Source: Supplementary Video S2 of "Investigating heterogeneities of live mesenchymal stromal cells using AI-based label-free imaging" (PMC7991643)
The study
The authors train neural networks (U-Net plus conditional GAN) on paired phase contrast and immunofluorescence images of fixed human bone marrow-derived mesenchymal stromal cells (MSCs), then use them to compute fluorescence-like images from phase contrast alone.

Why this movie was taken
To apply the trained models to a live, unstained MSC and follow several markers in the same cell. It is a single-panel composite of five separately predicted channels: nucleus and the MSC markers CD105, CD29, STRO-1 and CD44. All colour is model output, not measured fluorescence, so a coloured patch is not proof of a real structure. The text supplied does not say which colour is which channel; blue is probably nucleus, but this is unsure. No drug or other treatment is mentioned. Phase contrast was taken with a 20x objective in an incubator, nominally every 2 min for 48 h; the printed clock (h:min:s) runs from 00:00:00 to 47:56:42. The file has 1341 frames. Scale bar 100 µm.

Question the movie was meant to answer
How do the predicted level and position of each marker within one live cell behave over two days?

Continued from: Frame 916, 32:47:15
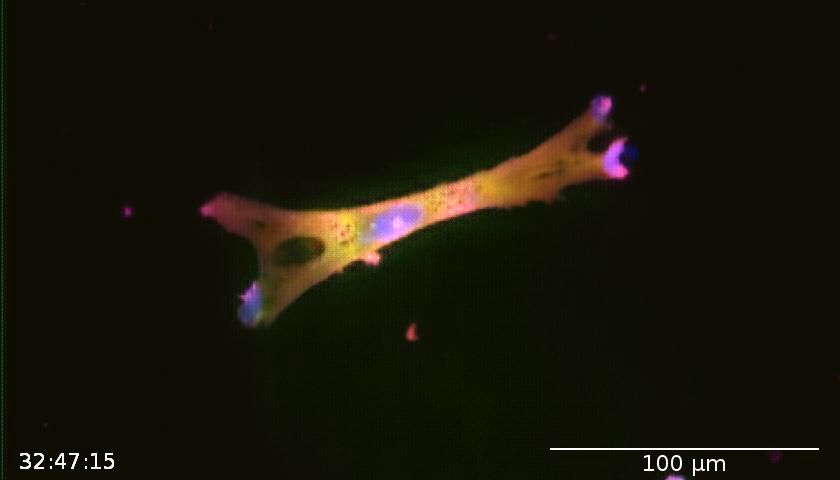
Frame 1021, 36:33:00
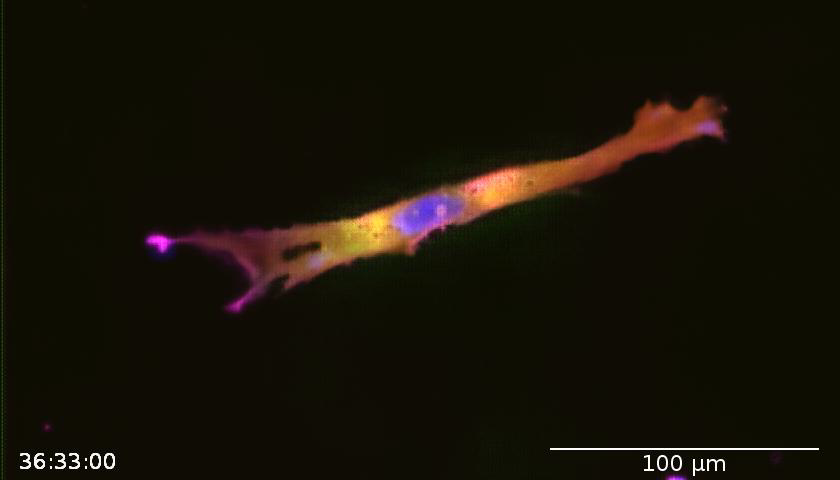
The cell has pulled itself out into its longest shape yet, reaching about 230 µm by 34:36. Most of the gain came from 34:04, as the far pole pushed out and one rear arm stretched nearly to a thread. That length was not held steadily: the far pole repeatedly slipped and re-extended, and at 35:28 the long rear arm lost about 25 µm, cutting the cell to about 190 µm before it regained some 220 µm by 35:41. Both ends therefore probably still turn their adhesions over quickly. The far pole branched, tapered and finally spread a ragged fan. The nucleus first drifted rearward, then moved about 17 µm toward this pole by 35:15 and stopped, probably as pull rebalanced.

My reading that the rear arms were becoming one broad edge was premature. By 33:25 the second rear arm had lost over 30 µm and the web had gone. Both returned by 34:04 around a similar gap. The arm then withdrew and regrew repeatedly, and the web has re-formed as a perforated sheet, now thinned to a concave strand beside a slit. Spreading and tension probably keep alternating here.

The nuclear patch looks longer only at the end, so stretching is unproven. Its signal again flashed at an arm tip, and the marker blends show no lasting trend.

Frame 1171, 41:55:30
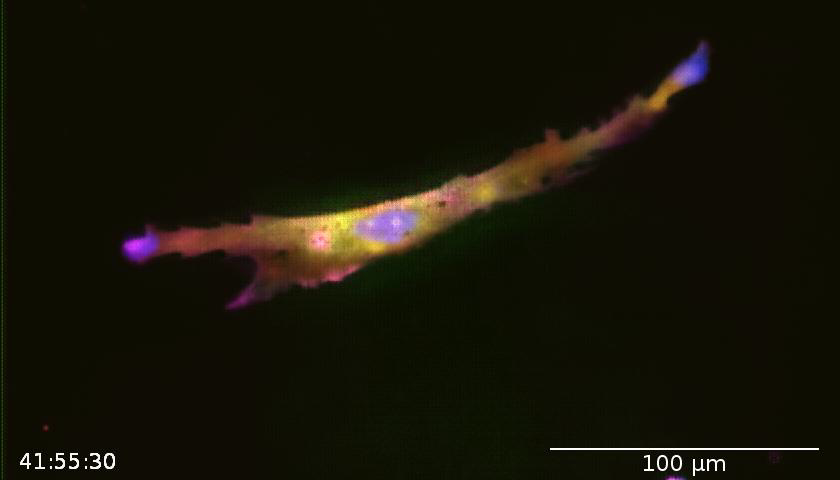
The cell stretched further, to about 250 µm by 39:01, then lost its far anchorage and rebuilt it. The far pole first advanced over 25 µm. Both rear arms then lengthened by about 30 µm, and the nucleus moved about 11 µm toward them, consistent with stronger rear pull. By 40:05 the far arm had thinned to a thread, and its tip receded nearly 30 µm more by 41:03, probably as its adhesions failed under tension. Within 52 minutes it regrew about 40 µm in a new direction.

A strand split from the far shaft and left a persistent side spur, perhaps a retained adhesion, now gone. Between the rear arms, the deep cleft partly refilled with spread membrane. The nucleus ends about 16 µm rearward, undoing its earlier advance.

The nuclear patch was short at greatest stretch, again weakening stretch-elongation, and nuclear-like signal still capped arm tips. The body's marker blend shifted only late, alongside reshaping, so changed expression is unproven.

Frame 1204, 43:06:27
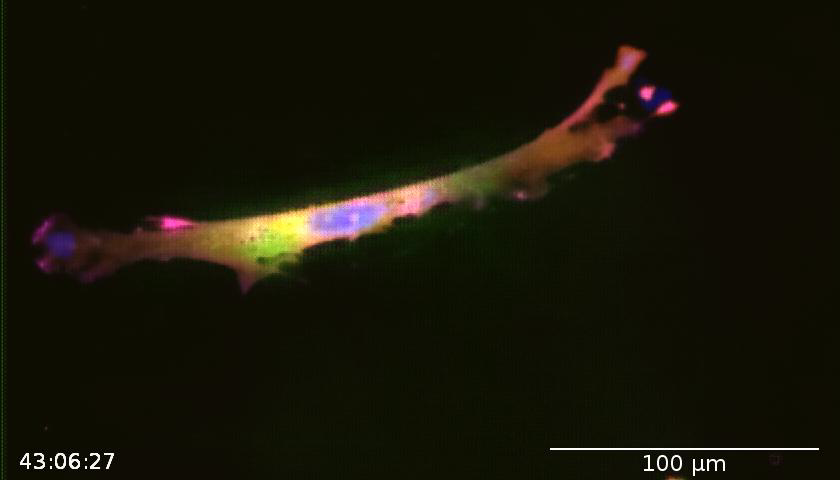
The cell is now pulling more strongly rearward: one rear arm advanced steadily by about 33 µm, with a broad, ragged tip that suggests sustained actin assembly and fresh adhesion. Its rebuilt far anchorage lost ground meanwhile. The far tip slipped back, spread briefly, then a slit opened along its shaft by 42:21 and split the end into frayed strands by 42:40. Adhesions there probably failed unevenly, with the membrane between them retracting. The shaft has since partly refilled, but its end remains forked around gaps.

The nucleus hardly moved until that split, then shifted about 10 µm rearward within 13 minutes, as expected when opposing pull weakens. The second rear arm alternately withdrew and regrew and is now a short spike. In the last 13 minutes the margin beside the nucleus pulled in, leaving scalloped edges.

The nuclear patch lengthened as the body narrowed, reviving sideways squeezing as a possibility, though one frame cannot prove it. Brighter marker signal rearward of the nucleus could reflect thickness.

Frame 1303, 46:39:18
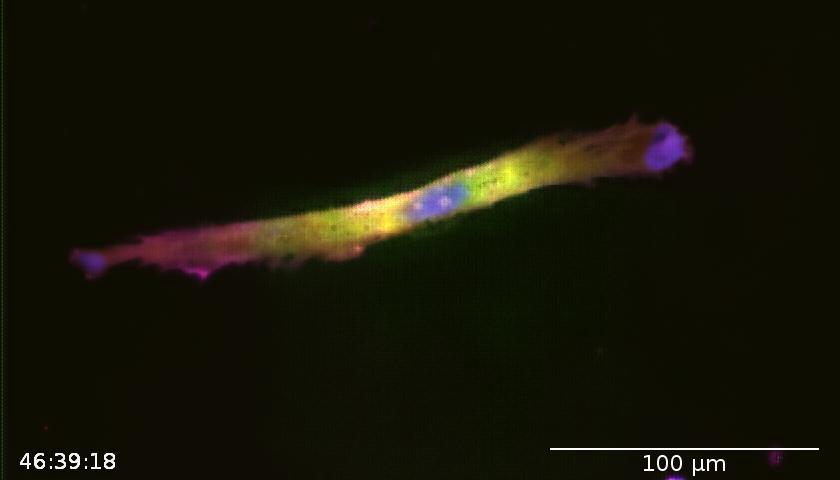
The cell has carried its nucleus about 33 µm toward the far pole, so the stronger rearward pull I inferred was not sustained. The first 20 µm came by 44:17. In that time the rear tip reached the field edge, and one far prong drew out until the cell spanned at least 265 µm at 44:04. That prong then pulled back about 30 µm within seven minutes as its neighbour took over the tip and the far fork became one stalk. The nucleus still moved toward the far pole through this slip, so simple pull from the far tip cannot explain it; internal transport or uneven traction along the shaft could.

The nucleus then paused for nearly two hours while the rear arm slipped back, frayed and regrew. Meanwhile the far end swung sideways and lunged in a new direction by 46:07, leaving a thin strand toward its old site, probably a retraction fibre. It has since spread into a ragged fan as the rear slipped again, and the nucleus moved another 15 µm, consistent with firmer far grip. The second rear arm is gone as a distinct process.

The nuclear patch was compact at full stretch and stays so in this narrow body, weakening squeezing. A second patch in the far shaft vanished as the shaft widened, suggesting misprediction. Marker signal now flanks the nucleus, possibly reflecting redistributed thickness.

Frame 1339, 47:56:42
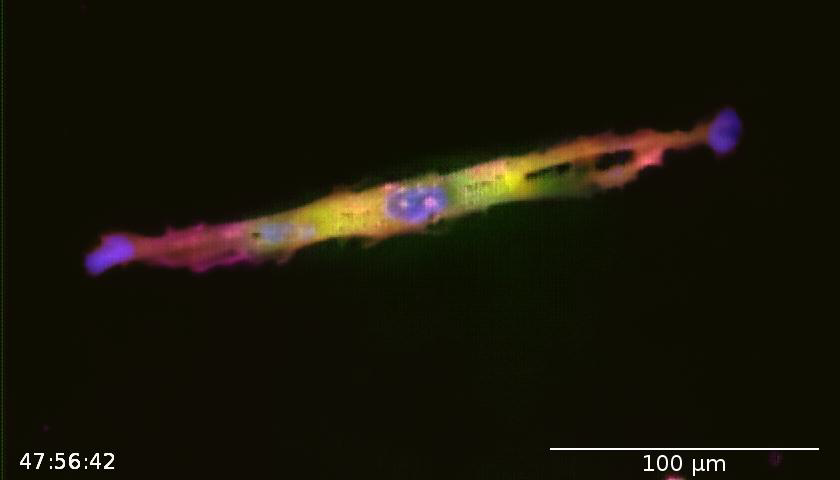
The cell ends the recording still in its tug-of-war, stretched to about 250 µm. The firmer far grip I inferred failed early: that tip lunged about 20 µm by 46:58, then slipped back about as far, fraying into spikes. As it crept out again, its shaft split around slits, one about 40 µm long by 47:30. The lower strand then lost its far attachment and recoiled, as expected if tension pulls thinned membrane apart between adhesions, before refilling towards the main stalk.

The rear pole withdrew roughly 20 µm by 47:18, leaving a thin strand, probably a retraction fibre, near its old tip. It regrew along that line between 47:30 and 47:43, suggesting the fibre preserved a path or adhesion. The nucleus moved about 9 µm rearward after 47:18, starting before that regrowth, so rear advance alone cannot explain it; it ends 7 µm rearward.

Nuclear-like caps on both tips and a pale patch 50 µm behind the compact nucleus remain probable mispredictions. Across two days the predicted blend rose and fell in episodes that followed neither cell length nor spread area, so changed expression remains unproven. The cell's outlined spread area did grow, by roughly 60%.

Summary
This single human bone marrow stromal cell moves by gripping through adhesions, probably extending arms by actin assembly and pulling on them by myosin contraction. For two days its arms competed without a lasting winner. It began as a broad fan with a narrow tail (00:00), reversed polarity by 01:36, then became a long bipolar spindle of about 220 µm by 13:19. The long arm recoiled about 40 µm near 16:00, and the nucleus swung one way, then back by 18:48. A third arm grew from the flank by 21:10, and three arms then slipped and regrew in turn (29:01). The near pole collapsed by about 90 µm in two steps by 30:25 and was rebuilt by 31:55. The two rear arms formed a temporary web (32:47), and the cell later stretched to at least 265 µm (44:04), ending near 250 µm. The nucleus repeatedly moved 10–30 µm, often after an arm slipped, yet ends only about 20 µm from the patches first seen. The outlined cell area grew by roughly 60%, and the cell did not visibly divide.

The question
The movie answers this partly for position and not reliably for level. Predicted marker signal stays strongest around the cell body and generally weaker in thin sheets and arms (00:00, 29:01, 32:47). If this movie shares the colour key printed on its companion, the clearest level change is in CD105. It nearly doubled within 13 minutes (16:39 to 16:52), stayed high on average until about 26 hours with dips between, and returned in shorter episodes. CD29, STRO-1 and CD44 overlap too much to separate here. Some CD105 flares came with sudden retractions (24:24, 30:25), but over the whole movie its level followed neither cell length nor spread area. It rose and fell with signal spilling past the cell edge, so phase halo is at least as good an explanation as expression. Nuclear-like caps at arm tips (18:48, 29:01, 47:56) are very probably mispredictions: in the companion movie similar caps lie on dense, phase-dark process ends, and the model even colours passing debris (07:37). Contaminants also cause mispredictions in related stromal cell models (PMC10663640).

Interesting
First, lost arms often regrew along their old paths (23:13, 26:33, 31:55, 47:43), sometimes toward a fragment left behind. Surviving tethers or adhesive residue may act as short-term memory. Other migrating cells leave footprints on the substrate that steer later movement (PMC8257581). Regrowth is clear here; the mechanism is a guess. Image membrane dye and paxillin, then cut the tether by laser and see whether arms still return.

Second, arms thinned to threads while others filled, and sheets opened around gaps (28:22, 32:47, 47:30). Arms may share limited cytoplasm and membrane, coupling their competition. I am moderately confident in the pattern, less in the cause. Measure arm volume with a cytoplasmic dye alongside traction forces, and repeat with myosin inhibited.

Third, the cell grew in length and spread area without visibly dividing or making much net progress. It could be growing within a long cell cycle, flattening, or senescent; senescent stromal cells from bone marrow are about three times larger in area and slower than young ones (PMC12523980). The growth and the absence of division are clear, but one cell cannot decide among these. Test with dry-mass imaging, EdU, a senescence stain and many cells at different densities.

